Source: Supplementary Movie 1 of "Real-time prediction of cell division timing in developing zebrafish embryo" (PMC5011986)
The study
The authors film V2 neural progenitor cells in living zebrafish embryos, measure the 3D shape of single cells (elongation along three axes, and skewness), and test whether a statistical model can use shape to estimate when a cell will divide.

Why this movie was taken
It is the basic description of the cells used in the study, in an embryo with no manipulation described other than mounting in agarose with tricaine to stop spontaneous movement. The line is Tg(vsx1:GFP), in which GFP (shown in grey) is preferentially expressed in V2 cells; brightness varies with cell depth and state of maturation. Single panel: dorsal view of the trunk spinal cord, anterior to the left. Confocal z-stacks (20x dry objective, 25 °C), one frame every 2.5 min. The matching supplementary figure starts at the 16-somite stage. No clock or scale bar is visible in the frames supplied; the original pixel size was 0.516 µm, but the movie appears to have been resized.

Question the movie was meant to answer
How do the shape and behaviour of individual GFP-positive V2 cells vary over time in the living spinal cord?

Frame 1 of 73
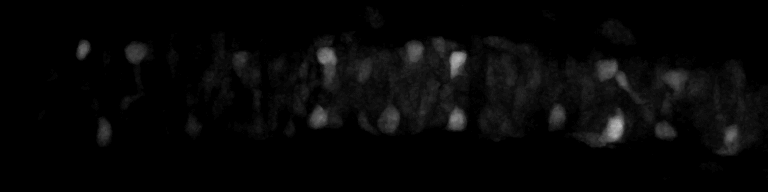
The trunk spinal cord here is a neuroepithelium whose two halves meet at the midline, where progenitors have their apical ends; their basal ends face the lateral surfaces. Within it, V2 progenitors switch on vsx1, and the GFP reporter fills their cytoplasm, so each cell's shape can be read directly. From other zebrafish work, such a progenitor makes one final division into a pair of interneurons, one excitatory V2a and one inhibitory V2b, separated by Delta–Notch signalling between the sisters [PMC9799969]. To divide, a cell generally shortens and rounds as its cortex stiffens, and the study asks whether shape forecasts that moment.

At the start, V2 cells occupy both sides of the cord at different stages. The brightest bodies sit along the lateral margins, spaced along the trunk, while much dimmer, elongated profiles lie between them; these are probably younger or deeper cells. In the close-up, one cell is pear-shaped, its broad body lateral and its taper pointing toward the midline, which suggests a retained or retracting apical process. The cell opposite is rounder with only a short medial point. It may be nearer division, but a single frame cannot distinguish that from a newborn neuron. A dimmer cell near the anterior end is rounder still, a better mitotic candidate. Farther posterior, a slender oblique profile points toward the midline beside a bright body; a dark gap separates them, so it is probably a separate elongated cell rather than a process. No division is evident yet.

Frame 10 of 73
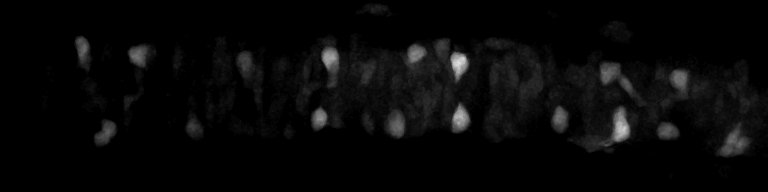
Two V2 progenitors divide, one on each side of the anterior cord, while their neighbours reshape without doing so. The cell that was nearly round at the start becomes obliquely two-lobed within 2.5–5 minutes, and its medial lobe throws out a small bud at 10 minutes; the lobes then press into one outline, so this division is probable. Across the midline, the anterior-most cell goes from oval to round within about 5 minutes, stays round for roughly 12 more, then is clearly two-lobed at 20 minutes. This fits mitotic rounding, with cortical actomyosin tension and osmotic pressure making room for the spindle [PMC7423972], followed by cleavage. Both divisions lie near the lateral margin rather than at the apical midline. Other zebrafish studies also describe non-apical divisions of Vsx1 progenitors [PMC5356445]. Sister fates cannot be read yet.

In the close-up, the pear-shaped cell shortens its medial taper and bulges posteriorly, then regains a point, so shortening alone did not lead to division here. The cell opposite sharpens its medial tip, weakening the idea that it was nearer division. Just anterior to the first dividing cell, its neighbour gains a dim medial extension, either its own remodelled process or a dimmer cell behind it.

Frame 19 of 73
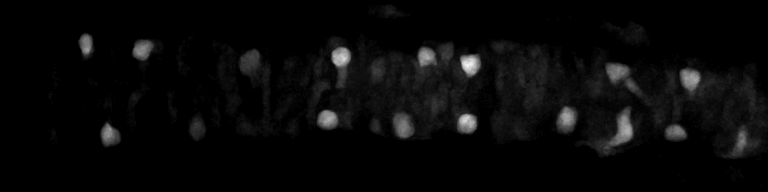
Several V2 progenitors now seem to enter mitotic rounding, a few minutes apart rather than in step. In the close-up, the cell opposite the pear-shaped one withdraws its sharp medial tip within one frame (about 2.5 minutes), is nearly spherical by about 12 minutes, and stays round for about 10 more. This revives the idea that it is nearing division, although no cleavage shows. Its medial point earlier therefore did not rule out imminent rounding. More anteriorly, a facing pair also rounds, one cell well after the other; a thin medial strand persists beside the later one, either its own process or a dimmer cell behind.

The pear-shaped cell instead loses its taper and broadens into a wedge, without becoming spherical, so process retraction and rounding are separable.

The two daughters of the anterior-most progenitor press together over about 10 minutes and then share one medially pointed outline, probably as cortical tension falls and they re-spread against each other. Once they overlap, the pair could be mistaken for a single undivided cell, so an outline alone does not report whether a V2 cell has divided.

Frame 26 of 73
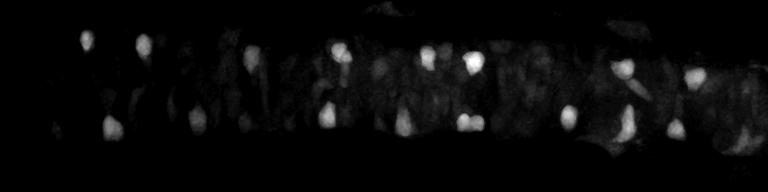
Three V2 progenitors complete mitosis in turn, confirming that the rounding seen earlier was preparation for division. In the anterior facing pair, the cell that rounded first is cleaved obliquely within about 2.5 minutes. The progenitor opposite the wedge-shaped cell follows at 5 minutes, passing from sphere to two lobes between frames, and its daughters lie side by side along the anterior–posterior axis. The later-rounding cell of the facing pair becomes two-lobed at about 12–15 minutes. This fast step is probably contractile-ring ingression, and all three cells cleave near the lateral margin.

The first pair of daughters merges into one medially pointed outline within about 12 minutes of cleavage, as the earlier anterior-most pair did, so merging is a common sequel to division here.

The wedge-shaped cell remains undivided. In the posterior cord, a flattened cell regrows a medial point, while its diagonal neighbour compacts at its posterior end and keeps a square anterior flap. The dim oblique profile beside it stays separated by a narrow dark gap and tapers on its own, as expected of a separate elongated cell.

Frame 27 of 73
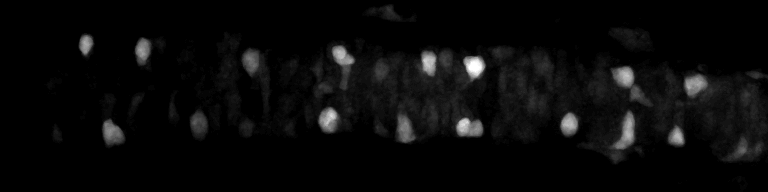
V2 cells that are not cleaving keep remodelling their edges within a single 2.5-minute interval. The dim oblique profile in the posterior cord changes clearly: its end nearest the compact bright cell broadens from a rod into a triangle with a short new corner, while its far tip persists. A shape change of its own supports the idea that it is a separate, dimmer cell. Diagonally across, the cell with a medial point narrows and sharpens, and the cell facing it across the midline becomes more angular. Both changes probably reflect cortical and process remodelling rather than entry into mitosis.

The bent, elongated cell keeps its lateral foot and medial arm. Just anterior to it, an oval cell shortens slightly toward round; it may be starting to round up, but one frame cannot establish this. The recent daughters remain paired, although one anterior pair withdraws its shared medial point and becomes rounder in outline. No new cleavage is evident, so this rounding of a pair after division resembles, but is not, mitotic entry.

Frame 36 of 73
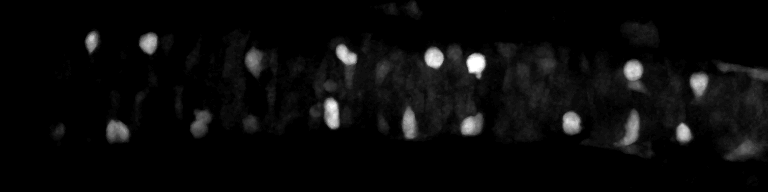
Another set of V2 progenitors rounds up, and two cells probably divide. Just anterior to the bent elongated cell, the oval cell becomes spherical within 2.5 minutes, stays so to about 17 minutes, and by 20 shows two mediolateral lobes with a waist and a brighter overlap between them. The dim anterior cell is round from about 7 minutes, stretches obliquely at 20 and is two-lobed 2.5 minutes later, consistent with anaphase elongation followed by cleavage.

In the posterior close-up, the bright cell beside the dim oblique profile draws in its square anterior flap and is spherical by about 12 minutes, probably by cortical tension; it has not cleaved. A mid-cord cell also becomes spherical, and its wedge-shaped posterior neighbour rounds but keeps small, changing protrusions.

The diagonally placed posterior cell nearly rounds by 10 minutes, then regrows its medial point, so brief rounding is not commitment to divide. The first-divided facing cell's daughters now form a mediolaterally elongated pair, suggesting rearrangement after division. The dim oblique profile narrows back to a rod within one frame, so its broadening was reversible reshaping.

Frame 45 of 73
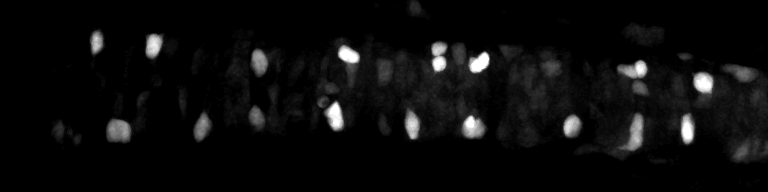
Three V2 progenitors that had rounded appear to divide, each along a different axis. The sphere in the posterior close-up shows a faint dim band at 2.5 minutes, possibly the chromosome plate excluding GFP or early furrowing, and is cleaved along the anterior–posterior axis by 7.5 minutes. By 12.5 minutes its daughters have flattened against each other; the anterior one then draws out a point while its sister stays compact. This probably reflects cortical relaxation and re-spreading, and does not reveal V2a or V2b fate.

The mid-cord wedge-shaped cell, nearly round for the first 5 minutes while a small protrusion came and went, stretches obliquely by 7.5 minutes and is two-lobed by 15, so its protrusions had not ruled out division. Its anterior neighbour stays round longer, then splits mediolaterally between 12.5 and 15 minutes.

The most posterior pear-shaped cell loses its medial taper between 7.5 and 12.5 minutes and stays nearly spherical, making it the next mitotic candidate. The cell opposite instead elongates mediolaterally, again showing that its earlier rounding was reversible.

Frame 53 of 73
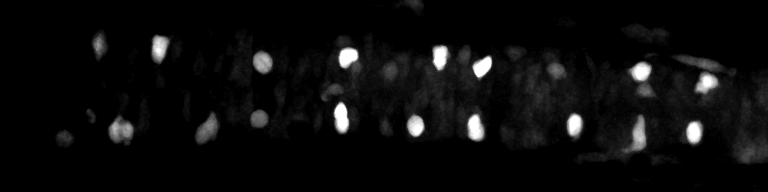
The posterior V2 progenitor flagged as the next mitotic candidate probably divides. It stays spherical for 5 minutes, lengthens by 7.5, and by 10 looks like two overlapping bodies along an oblique axis. The anteromedial body then narrows and grows small, uneven protrusions, while the lateral one stays compact. This fits anaphase elongation, cleavage and asynchronous re-spreading, although overlap in depth hides a clean cleft.

The cell opposite keeps its long mediolateral form until 12.5 minutes, then shortens and widens by 17.5. Because it had nearly rounded and reverted before, this could be mitotic entry or another reversible contraction. An undivided mid-cord cell on the same side also compacts late.

In a dimmer facing pair farther anterior, one cell rounds by about 7.5 minutes, stays round, and now shows a faint oblique band, possibly GFP-excluding chromosomes or early cleavage; its partner becomes round only at the end, as does a very dim cell at the cord's anterior end. Meanwhile, the previously side-by-side mid-cord and posterior daughters merge in outline, consistent with rearrangement or overlap after division.

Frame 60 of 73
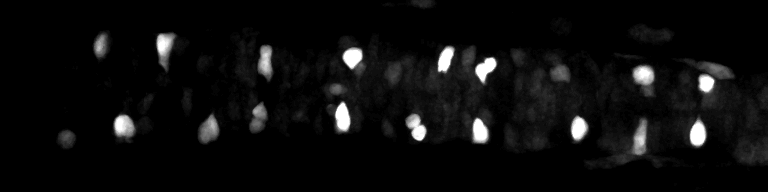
Three more V2 progenitors divide, again with rounding preceding a fast cleavage. In the dim facing pair, the cell with the faint band becomes two-lobed by 5 minutes, supporting a mitotic reading of that band; its medial daughter throws out blunt projections until about 7.5 minutes while its sister stays round, and both then stretch mediolaterally. Its partner stays spherical until about 10 minutes, elongates obliquely, and is two-lobed by 15. The mid-cord cell that had compacted loses its last small lateral nub, remains a sphere for at least 5 minutes, then splits obliquely within the final 2.5 minutes, probably by rapid contractile-ring closure. The very dim anterior-most cell stays spherical throughout without cleaving.

The posterior cell I considered possibly entering mitosis instead lengthens and regrows a medial point by 17.5 minutes, so its contraction was again reversible. The probable daughters nearby withdraw their uneven protrusions within about 5–10 minutes. In the close-up, the divided pair opposite extends a thin medial process at 5 minutes and has mostly retracted it by 10, probably brief actin-driven probing of neighbouring tissue.

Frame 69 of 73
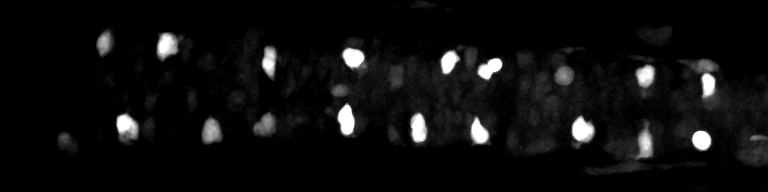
The posterior V2 progenitor that twice contracted and reverted now seems to commit to mitotic rounding. It keeps its medial point for about 10 minutes, loses it by 12.5, and stays nearly spherical to the end without cleaving. Sustained rounding therefore separates this episode from its earlier contractions better than shortening alone. A dimmer cell on the opposite side is also spherical from about 10 minutes.

The newly divided mid-cord daughters re-spread unequally: within 2.5 minutes the medial one throws out several blunt projections, perhaps blebs or actin-driven protrusions, while its sister stays round. By 7.5 minutes they press together, and by 15 they share one mediolateral outline. The dim anterior-most sphere becomes two-lobed along the anterior–posterior axis at 2.5 minutes, one lobe much fainter and perhaps deeper; the two bodies stay adjacent, so it probably divided.

The dim elongated posterior cell thins its medial arm to a knobbed neck while its body bulges, probably cytoplasm moving laterally; mitotic entry is unproven. Facing it, the merged daughters of an earlier division lose their shared round outline and become angular, which is re-spreading rather than mitosis. Just anterior to the elongated cell, another mid-cord outline broadens and shows a second body beside its medial point at the end, as expected of overlapping daughters moving apart.

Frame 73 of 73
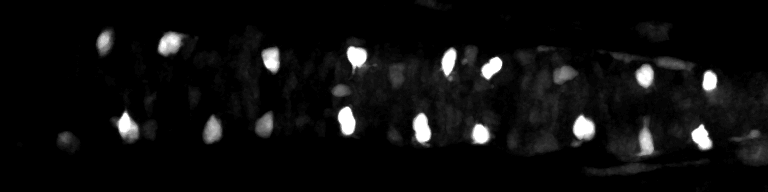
The posterior V2 progenitor that had twice reverted now divides, confirming that its third, sustained rounding was commitment to mitosis. After roughly 15 minutes as a near-sphere, it is cleaved obliquely between 5 and 7.5 minutes, a rapid step consistent with contractile-ring closure. By 10 minutes the anteromedial daughter has drawn out a medial point and the cleft has partly filled, probably as cortical tension falls and the daughters re-spread; this does not reveal their fates.

The dimmer sphere on the opposite side becomes two-lobed within 2.5 minutes, mainly along the anterior–posterior axis, then turns angular, so it probably divided too. In contrast, a mid-cord body becomes two-lobed without first rounding, more likely daughters rearranging than a new division. The dim elongated cell keeps its neck, giving no support for mitotic entry.

At the cord's lateral edge, a faint cell flattens and shifts anteriorly within 10 minutes, probably a migrating non-V2 cell, although its identity is unknown.

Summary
V2 progenitors sit along both lateral margins of the trunk cord, and their vsx1:GFP-filled bodies report shape. Most follow one sequence: a cell with a medial point or taper withdraws it, becomes nearly spherical, holds that form for about 10–18 minutes, then cleaves within one or two frames. This fits actomyosin-driven mitotic rounding followed by contractile-ring closure. Daughters press together, re-spread and often merge in outline.

Over 180 minutes I count roughly 17 clear or probable divisions, staggered rather than synchronous: one probable within the first 5 minutes, one at 20, three between 47 and 58, one probable at 85 and a dim anterior cell near 87, three between 95 and 103, one probable near 120, three between 135 and 148, one probable at 150, and two after 170 (one probable). No cell clearly divided twice, in line with the authors' statement that all V2 cells divide once. The posterior elongated cell stayed undivided. Individual V2 cells brightened severalfold while the dim tissue around them did not, consistent with continued reporter accumulation, although depth may contribute; bright cells saturate in the second half, which hides boundaries between sisters. From other work, each division typically yields one V2a and one V2b neuron [PMC9799969]; this movie cannot show fates.

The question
The movie answers this partly. It shows clearly that individual V2 cells change shape continually, and that sustained rounding precedes most divisions whose approach can be followed (spheres at frame 36 had cleaved by frame 45; two-lobed cells at frames 26 and 60). It also shows variation: before rounding, cells were pear-shaped, wedge-shaped, pointed or elongated, and division times spread over nearly three hours. Shortening alone was a poor predictor, since one posterior cell contracted twice, to a width about 0.7–0.8 of its length, and reverted; it divided at about 175–178 minutes after roughly 15 minutes at 0.9 or above. The dorsal projection hides depth, so three-axis elongation and skewness cannot be read, some divisions remain probable, and predictive accuracy is not tested here.

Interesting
Reversible rounding: the posterior cell's two reverted contractions (near frames 31 and 52–55) suggest that cortical contraction can occur without mitotic commitment. I am fairly confident of the shape changes, not the cause. Imaging a cell-cycle reporter and myosin together would test whether these occur in G2.

Lateral cleavage with varied axes: divisions occurred away from the midline, along anterior–posterior, mediolateral and oblique axes. Position is clear, and non-apical division of Vsx1 progenitors is known [PMC5356445], while angles are approximate in projection. Variable orientation could mean that fate depends on sister signalling more than spindle angle. Spindle and polarity markers, with V2a and V2b reporters, would test this.

Unequal re-spreading: after several divisions, one daughter extended points or blunt projections while its sister stayed compact (frames 45, 53, 56 and 61). This might reflect unequal inheritance of process or cortex, early fate differences, or chance. I am unsure. Late on, several mid-cord pairs also put out short, fine feet along the lateral surface (frames 66–73); these may be early axons or basal protrusions, which differentiating spinal neurons are known to extend [PMC6584357]. Membrane labelling with sister-fate tracking, with and without Notch inhibition, would distinguish these.

